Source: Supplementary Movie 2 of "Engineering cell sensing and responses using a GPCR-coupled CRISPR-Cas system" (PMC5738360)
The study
The authors link a cell-surface receptor (GPCR) to the gene regulator dCas9-VPR. In their "ChaCha" design the receptor carries a protease (TEVp), and the adaptor protein ARRB2 is joined to dCas9-VPR by a site that this protease can cut. The receptor here, hM3D, responds to the synthetic drug CNO.

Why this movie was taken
It gives additional fields of view for the time-lapse description of the system. Human HEK293T cells with a GFP reporter gene were transfected with the system the day before; 20 µM CNO was added, or not, and imaging began immediately. The grey signal is mCherry, fused to ARRB2-TCS-dCas9-VPR, so it marks the fusion protein and any dCas9-VPR cut from it. GFP is not shown. Five fields per row: top without CNO (−CNO), bottom with CNO (+CNO). Widefield images every 0.5 h for 48 h; clock in hours, top right. Scale bar 50 µm.

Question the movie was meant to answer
Where in the cells is the mCherry-tagged protein over 48 h, and does this differ with and without CNO?

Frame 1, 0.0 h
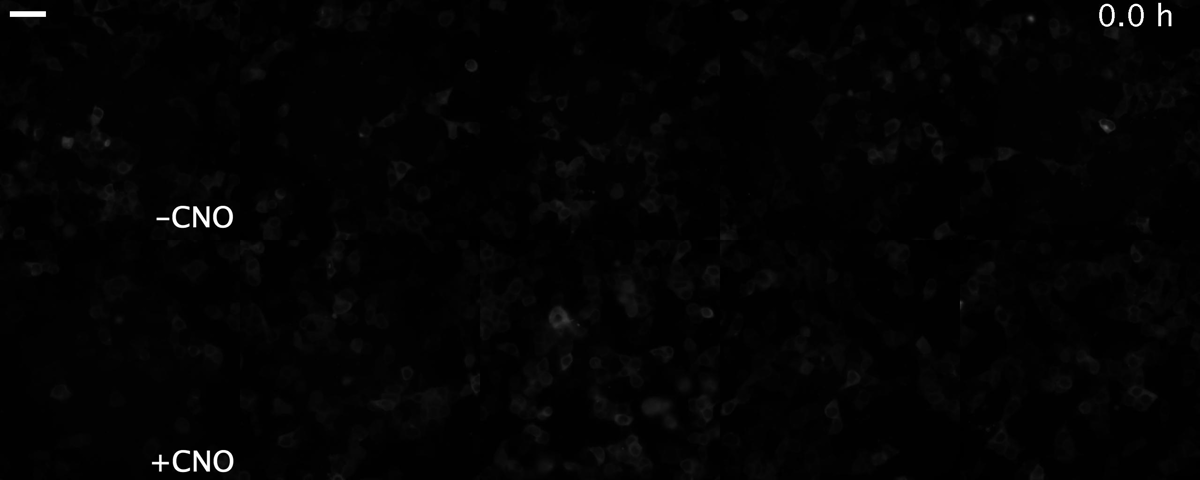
These HEK293T cells carry a synthetic relay from the cell surface to a GFP reporter gene. CNO binding to hM3D should recruit the cytosolic adaptor ARRB2, as β-arrestins are known to dock on activated, phosphorylated GPCRs. Docking brings the cleavage site of the ARRB2-TCS-dCas9-VPR fusion within reach of the receptor's TEV protease, which cuts dCas9-VPR free to enter the nucleus and, directed by a guide RNA, switch on the reporter. Because mCherry marks both intact fusion and cut dCas9-VPR, only its location can hint at release; the experiment asks whether CNO shifts that location.

At time zero the system looks unfired in both rows. In most clearly resolved cells, mCherry fills the cytoplasm around a darker nucleus, so the fusion is largely kept out; ARRB2's known nuclear export signal probably contributes. The +CNO cells show the same pattern, as expected with drug only just added. Signal is weak overall, consistent with expression still building a day after transfection, and varies greatly between neighbours, probably through unequal plasmid uptake. A few very bright, rounded cells may be dividing, dying or strongly expressing. Widefield blur prevents separating membrane-bound from cytosolic protein or excluding a small nuclear pool.

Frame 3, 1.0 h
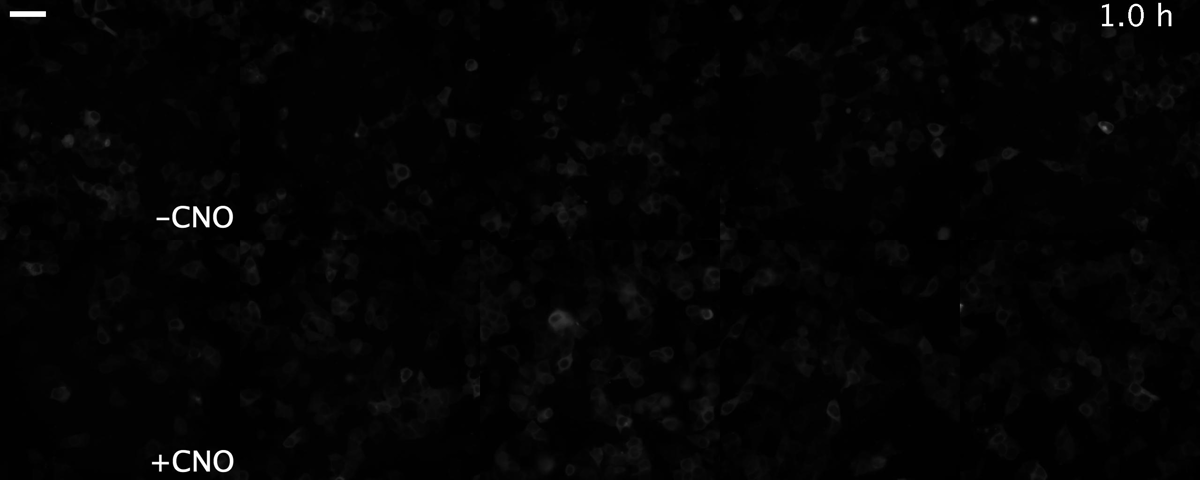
After an hour with CNO, the relay shows no visible output at the level of protein location. In both rows, resolved cells still hold mCherry in a cytoplasmic ring around a darker nucleus. β-Arrestins typically reach activated receptors within minutes, so docking and cutting may already have begun in +CNO cells. If so, the freed dCas9-VPR is probably too small a share of the pool, or enters the nucleus too slowly, to show against the uncut cytoplasmic fusion.

Many cells in both rows are slightly brighter, which fits continued synthesis from the plasmids rather than a drug effect. The brightest +CNO cell changes shape and its cytoplasm becomes more lopsided, but its nucleus stays clearly dark, so even a strong expresser has not begun visible import. A nearby blurred mass resolves into separate cells, probably loosely attached ones settling or a focus change.

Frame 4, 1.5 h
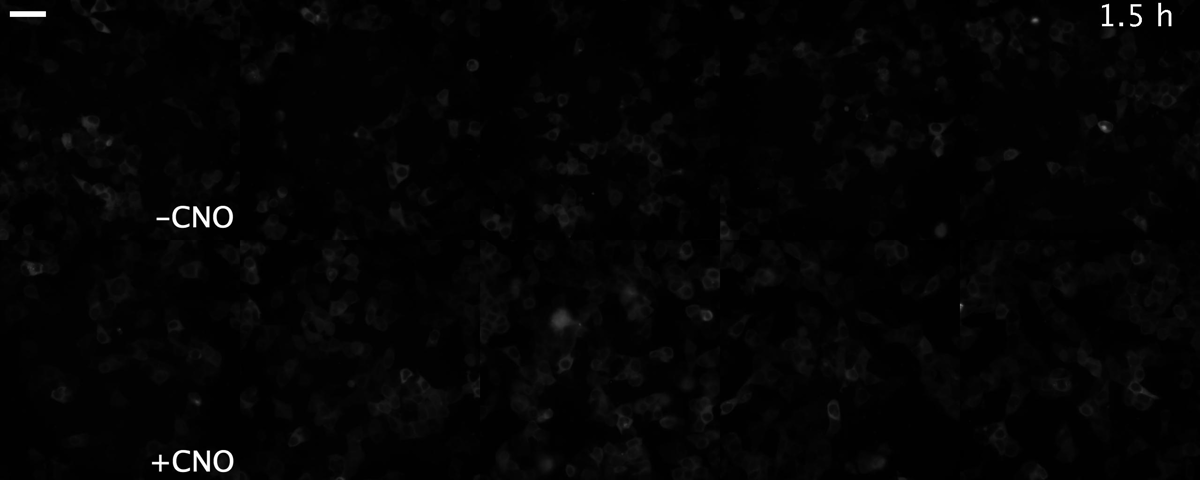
The relay still shows no visible nuclear output 1.5 h after CNO addition: clearly resolved cells in both rows keep mCherry in the cytoplasm around a darker nucleus. Any dCas9-VPR freed so far remains hidden beneath the larger cytoplasmic pool, or has not built up in nuclei.

The clearest change is in the brightest +CNO cell, which goes from a sharp cytoplasmic crescent around a dark nucleus to a blurred, rounded mass. It has probably rounded up and lifted out of focus, through mitosis, loosened attachment or early death; the blur would hide the nucleus, so its filled centre is not evidence of import.

Some −CNO cells also stretch or become crescent-shaped, showing ordinary motility without drug while their nuclei stay dark.

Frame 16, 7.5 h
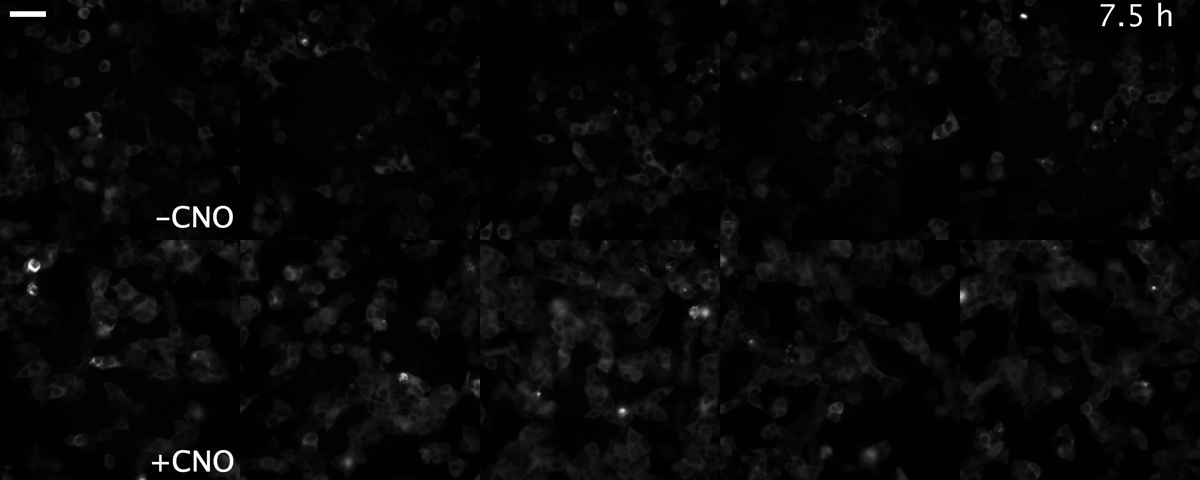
The +CNO cells now hold visibly more mCherry-tagged protein, but it still has not built up in their nuclei. The rise is gradual, clear by 3.5 to 5.5 h: the signal of the brighter cells grows about 3.5-fold from the start with CNO and about 2.3-fold without. The two rows overlapped at time zero, yet by now all five +CNO fields exceed all five −CNO fields, so chance differences in transfection or density are an unlikely full explanation. Because hM3D couples to Gq, its signalling may boost the plasmid promoters or slow loss of the protein. This is not a readout of cleavage.

The protein also concentrates in places. One +CNO cell goes from a smooth ring to bright clumps by about 4.5 h, and compact bright spots appear in several others. These could be arrestin-receptor complexes on endosomes, aggregates of overexpressed fusion, or dying cells; a few −CNO cells also have bright spots. Most resolvable nuclei remain darker than cytoplasm in both rows.

The blurred +CNO mass persists for most of these six hours, making the mitosis suggested earlier unlikely.

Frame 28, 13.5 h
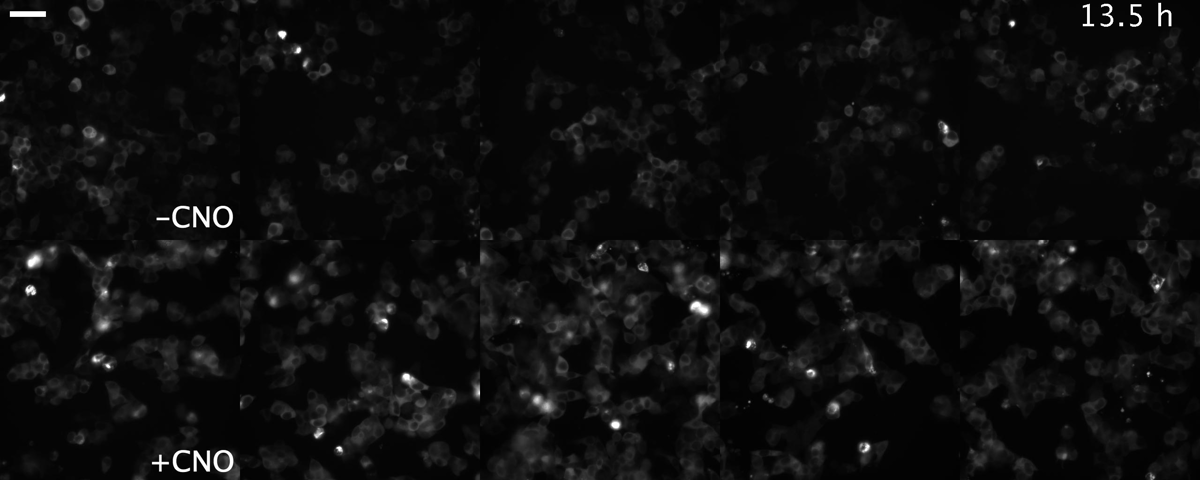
The +CNO cells keep accumulating the mCherry-tagged protein, still without visible nuclear build-up: where cells are sharp, including a small cluster beside the brightest pair, the cytoplasm still rings darker nuclei. The relay is nevertheless firing. In the separate GFP recording of these same fields, reporter becomes detectable at about 10.5 h in four +CNO fields and in all five by 13.5 h, while the −CNO fields stay essentially dark. A nuclear pool of dCas9-VPR too small to see here is therefore probably enough, since it acts at few DNA sites.

The steadiest change is in a growing minority of cells that become compact and intensely bright, mainly from about 10 h. The bright +CNO pair goes from clumps with dark gaps to nearly filled, but saturation and rounding make this poor evidence of import. Overexpression stress or death, concentrating protein as cells shrink, is more likely.

The −CNO cells stay dimmer, though their rings sharpen. Some also condense: one spread cell with a clear dark nucleus contracts into a bright body by about 11 h. Small bright particles also lie beside cells in the fifth −CNO field, so shedding or breakup does not require CNO either.

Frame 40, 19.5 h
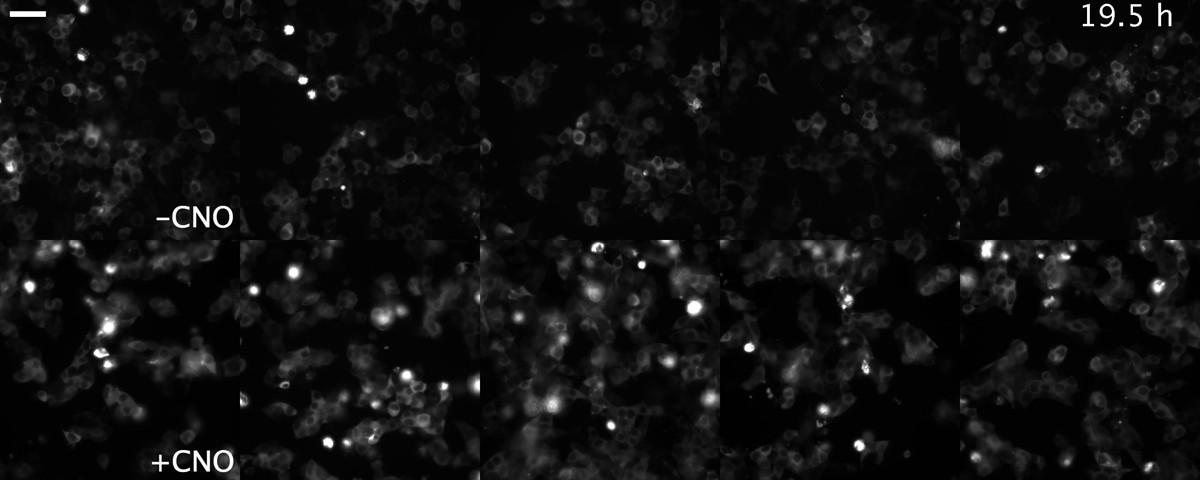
The mCherry-tagged protein still shows no general move into nuclei 19.5 h after CNO addition. Sharp cells in both rows, including a crowded group in the second +CNO field, keep cytoplasmic rings around darker nuclei. Intact fusion therefore probably still dominates the visible pool. The hidden nuclear share of dCas9-VPR is active, because the GFP recording of these fields shows reporter in all five +CNO fields and almost none without CNO; at least some GFP-positive cells appear to keep mCherry-dark nuclei.

What advances is condensation of strongly expressing cells. One +CNO cell with bright clumps and dark gaps fills in by about 15.5 to 16.5 h and stays compact; another keeps a bright ring around a dark centre until about 18.5 h, then largely fills. This resembles nuclear entry, but three −CNO neighbours also become bright, rounded bodies by about 17 h. Shrinkage and rounding, probably from stress or death, explain both better, though saturation leaves the nuclei unreadable.

Other +CNO cells gain signal more modestly, and hazier patches suggest cells piling above the focal plane. Such overlap adds out-of-focus light and probably exaggerates their brightness over −CNO cells.

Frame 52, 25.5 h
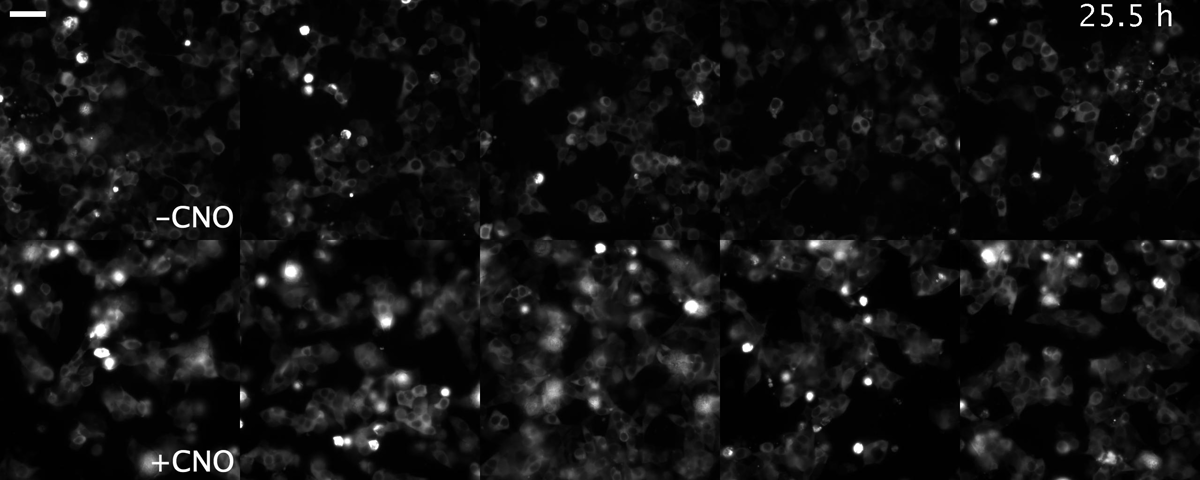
The +CNO cells are gaining mCherry-tagged protein much more slowly, and still show no general nuclear build-up. Away from the very bright bodies, signal in the brighter areas rises only about a tenth in six hours, so synthesis from the plasmids is probably now nearly balanced by turnover and dilution through growth. The −CNO cells keep rising slightly faster and begin to close the gap, so CNO seems to have brought accumulation forward. Sharp cells in both rows, including the crowded second +CNO field, still ring darker nuclei, so ongoing cleavage leaves most visible protein cytoplasmic.

Condensation continues cell by cell. In the fourth +CNO field, two irregular, clumpy cells give way to compact bright bodies by about 23.5 h; one site then holds two, through fragmentation or a neighbour condensing. Without CNO, a ring-shaped cell in the third field becomes a bright crescent, then a compact body by 25.5 h, and bright particles multiply among the crowded cells of the fifth field. The shared outcome again favours stress or death over drug-driven import.

The brightest +CNO pair barely changes shape over six hours, as expected of arrested or dead cells.

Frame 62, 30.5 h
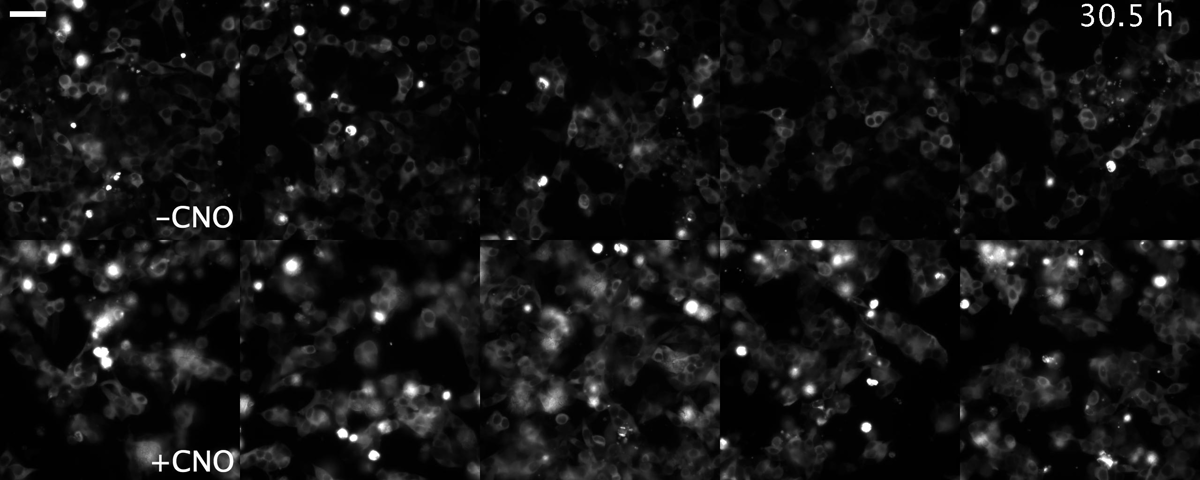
Thirty hours after CNO addition, most of the visible mCherry-tagged protein is still kept out of nuclei. The clearest case is in the third +CNO field, where a patch of cells, or possibly one multinucleate cell, keeps several dark, round nuclei sharply set in filled cytoplasm around a hazy, grainy middle. Any steady nuclear gain large enough to rival the cytoplasmic pool should have shown by now. The crowded group in the second +CNO field has become hazier, probably from piling up, so it no longer tests this well.

Loss of strongly expressing cells continues in both rows. A clumpy +CNO cell in the fourth field has become a compact, hazy body by about 29 h, and bright fragments appear low in the third, suggesting cell breakdown. Without CNO, a hazy cell in the third field gains a bright core by about 27 h, and one in the fifth condenses by 28 h. Again, drug-driven import is not needed to explain this.

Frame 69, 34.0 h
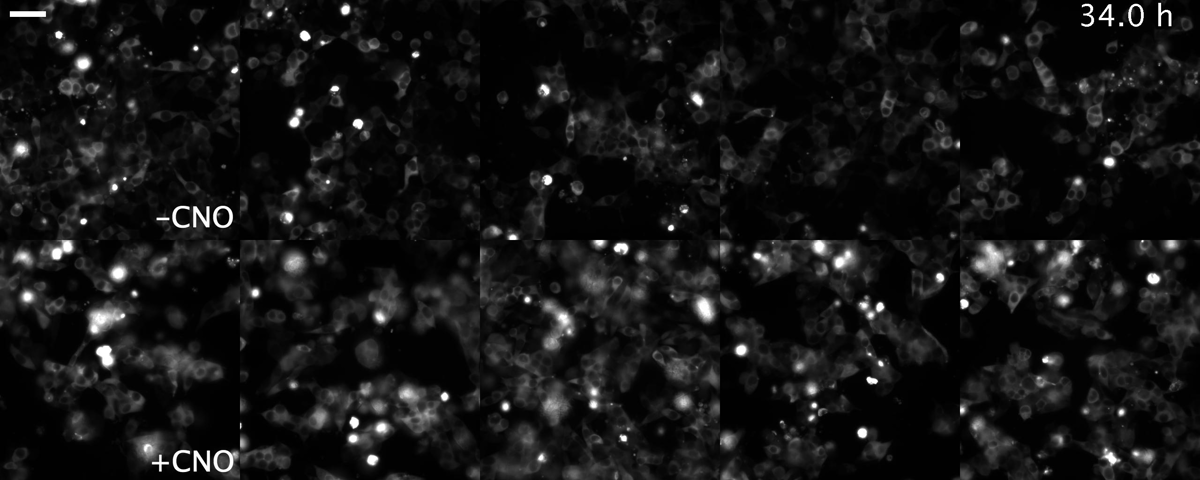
The relay still leaves most mCherry-tagged protein outside nuclei at 34 h. Sharp cells in both rows, including a −CNO chain in the fifth field with a row of dark nuclei, keep cytoplasmic signal around dark nuclei. The +CNO patch that gave the best test at 30.5 h still gives one: a cell at its tip and at least two at its far end keep clear dark nuclei, while its middle stays as hazy and grainy as before. Fewer nuclei are sharp there than at 30.5 h, which cell movement or overlap could explain.

The main change is again in strongly expressing cells. In the third +CNO field, a diffuse crescent-shaped mass gradually resolves into several bright cores, clearest from 33 h, probably as piled-up cells shrink or shift focus. A bright neighbouring pair becomes one oval body by about 31.5 h, through overlap or fusion, and a fragmented cell shrinks to a small bright remnant by 33 h. Without CNO, a hazy third-field cell also condenses by 31 h, so this fate still does not require the drug.

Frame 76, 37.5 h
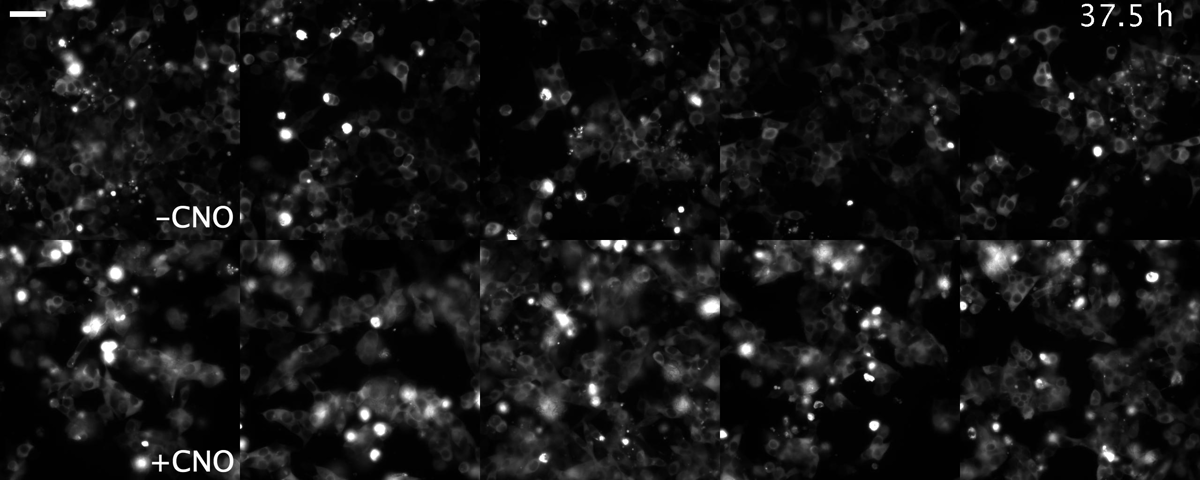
Cells keep breaking apart in the −CNO row, where they shed mCherry-filled fragments while the tagged protein in their intact neighbours stays cytoplasmic. In the first −CNO field, which already held scattered particles, more small bright bodies appear beside a cluster of ring-shaped cells at about 35 h and spread by 36 h; a second spray appears where an elongated cell had been. Clusters of discrete particles over one to two hours fit apoptotic bodies better than endosomes inside living cells, though no death marker confirms this. Similar specks lie in the third and fifth −CNO fields. Breakup therefore needs no drug, and transfection stress is a plausible cause.

In the first +CNO field, a bright mass separates into compact cores, probably as strongly expressing cells keep shrinking, although focus could contribute.

Resolvable nuclei in both rows remain darker than cytoplasm. The −CNO chain loses its clear row of nuclei as it rearranges, and a compact bright body appears beside it by 36.5 h.

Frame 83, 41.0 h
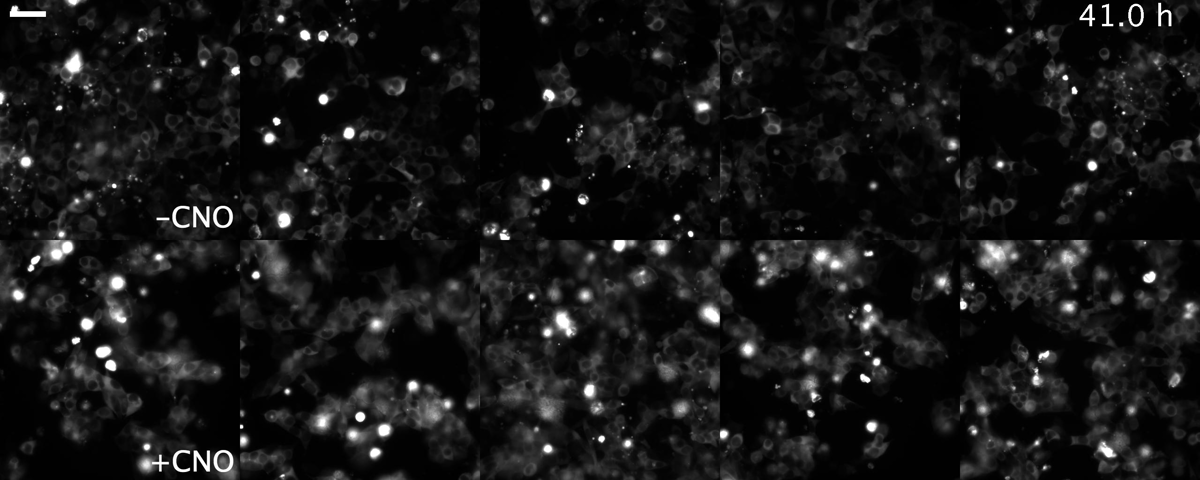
Strongly expressing cells keep shrinking and breaking up in both rows, while the visible mCherry-tagged protein in intact cells remains mainly cytoplasmic at 41 h. In the first +CNO field, an irregular, clumpy mass tightens into a compact body with a smaller one beside it by 39 h, and a blurred, elongated body nearby resolves into several bright lobes. Shrinkage and fragmentation of dying cells probably explain this, though focus may add sharpness. A grape-like cluster of fragments in the same field holds together until 39.5 h, then slips to the field edge at 40 h, where part of it remains visible, so it has drifted rather than been cleared.

Without CNO, small particles also scatter around a bright body at the edge of the first field by 39 h, so breakup again needs no drug.

A ring-shaped +CNO cell in the first field and its close neighbour keep dark nuclei to the end. Such survivors are the better test: freed dCas9-VPR has not become a dominant nuclear pool, although a small active share remains possible.

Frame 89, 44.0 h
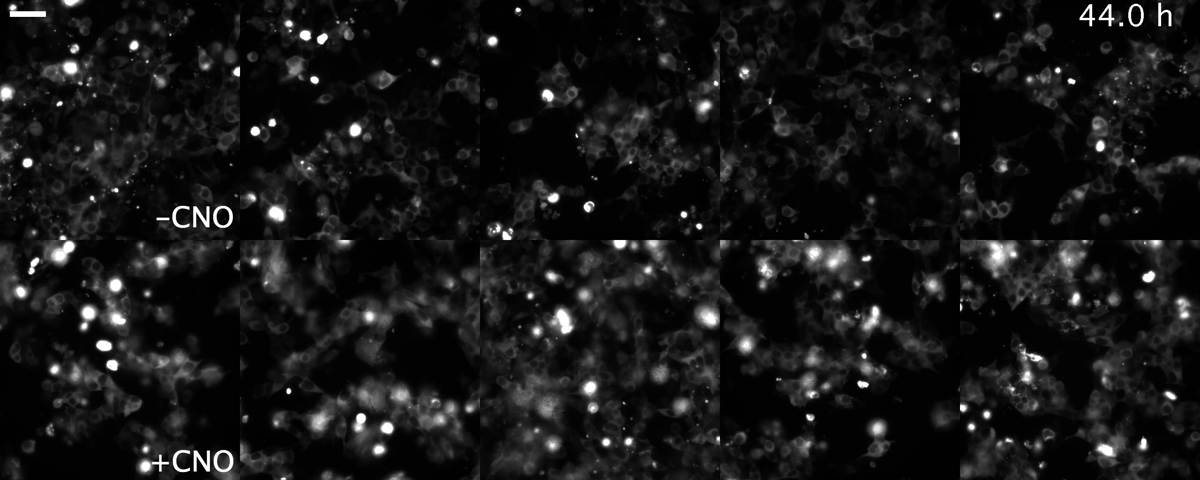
Three hours on, the relay still shows no CNO-dependent shift of mCherry-tagged protein into nuclei. Intact cells stay the informative ones: in the first field of each row, ring-shaped cells, including a close +CNO pair, keep dark nuclei throughout. Freed dCas9-VPR therefore still makes up too little of the visible pool to fill the nucleus. Enough acts all the same, because the GFP recording of these fields shows reporter still brightening, far more with CNO than without.

Debris from earlier breakup lingers among living cells. In the first −CNO field, scattered particles become a loose row along the edge of a hazy cell group by 43.5 to 44 h. They probably stick to, or are pushed by, moving cells; engulfment by neighbours, known in other epithelia, is possible but not resolved. The grape-like +CNO fragments also return at their field's edge, still uncleared.

Strongly expressing +CNO cells keep changing shape: a clumpy mass in the fifth field becomes more jagged, probably through continued breakdown. A bright body in the second shifts, blurs and dims by about 41.5 h, more likely by leaving focus than by detaching, since a hazy bright spot persists beside its former site.

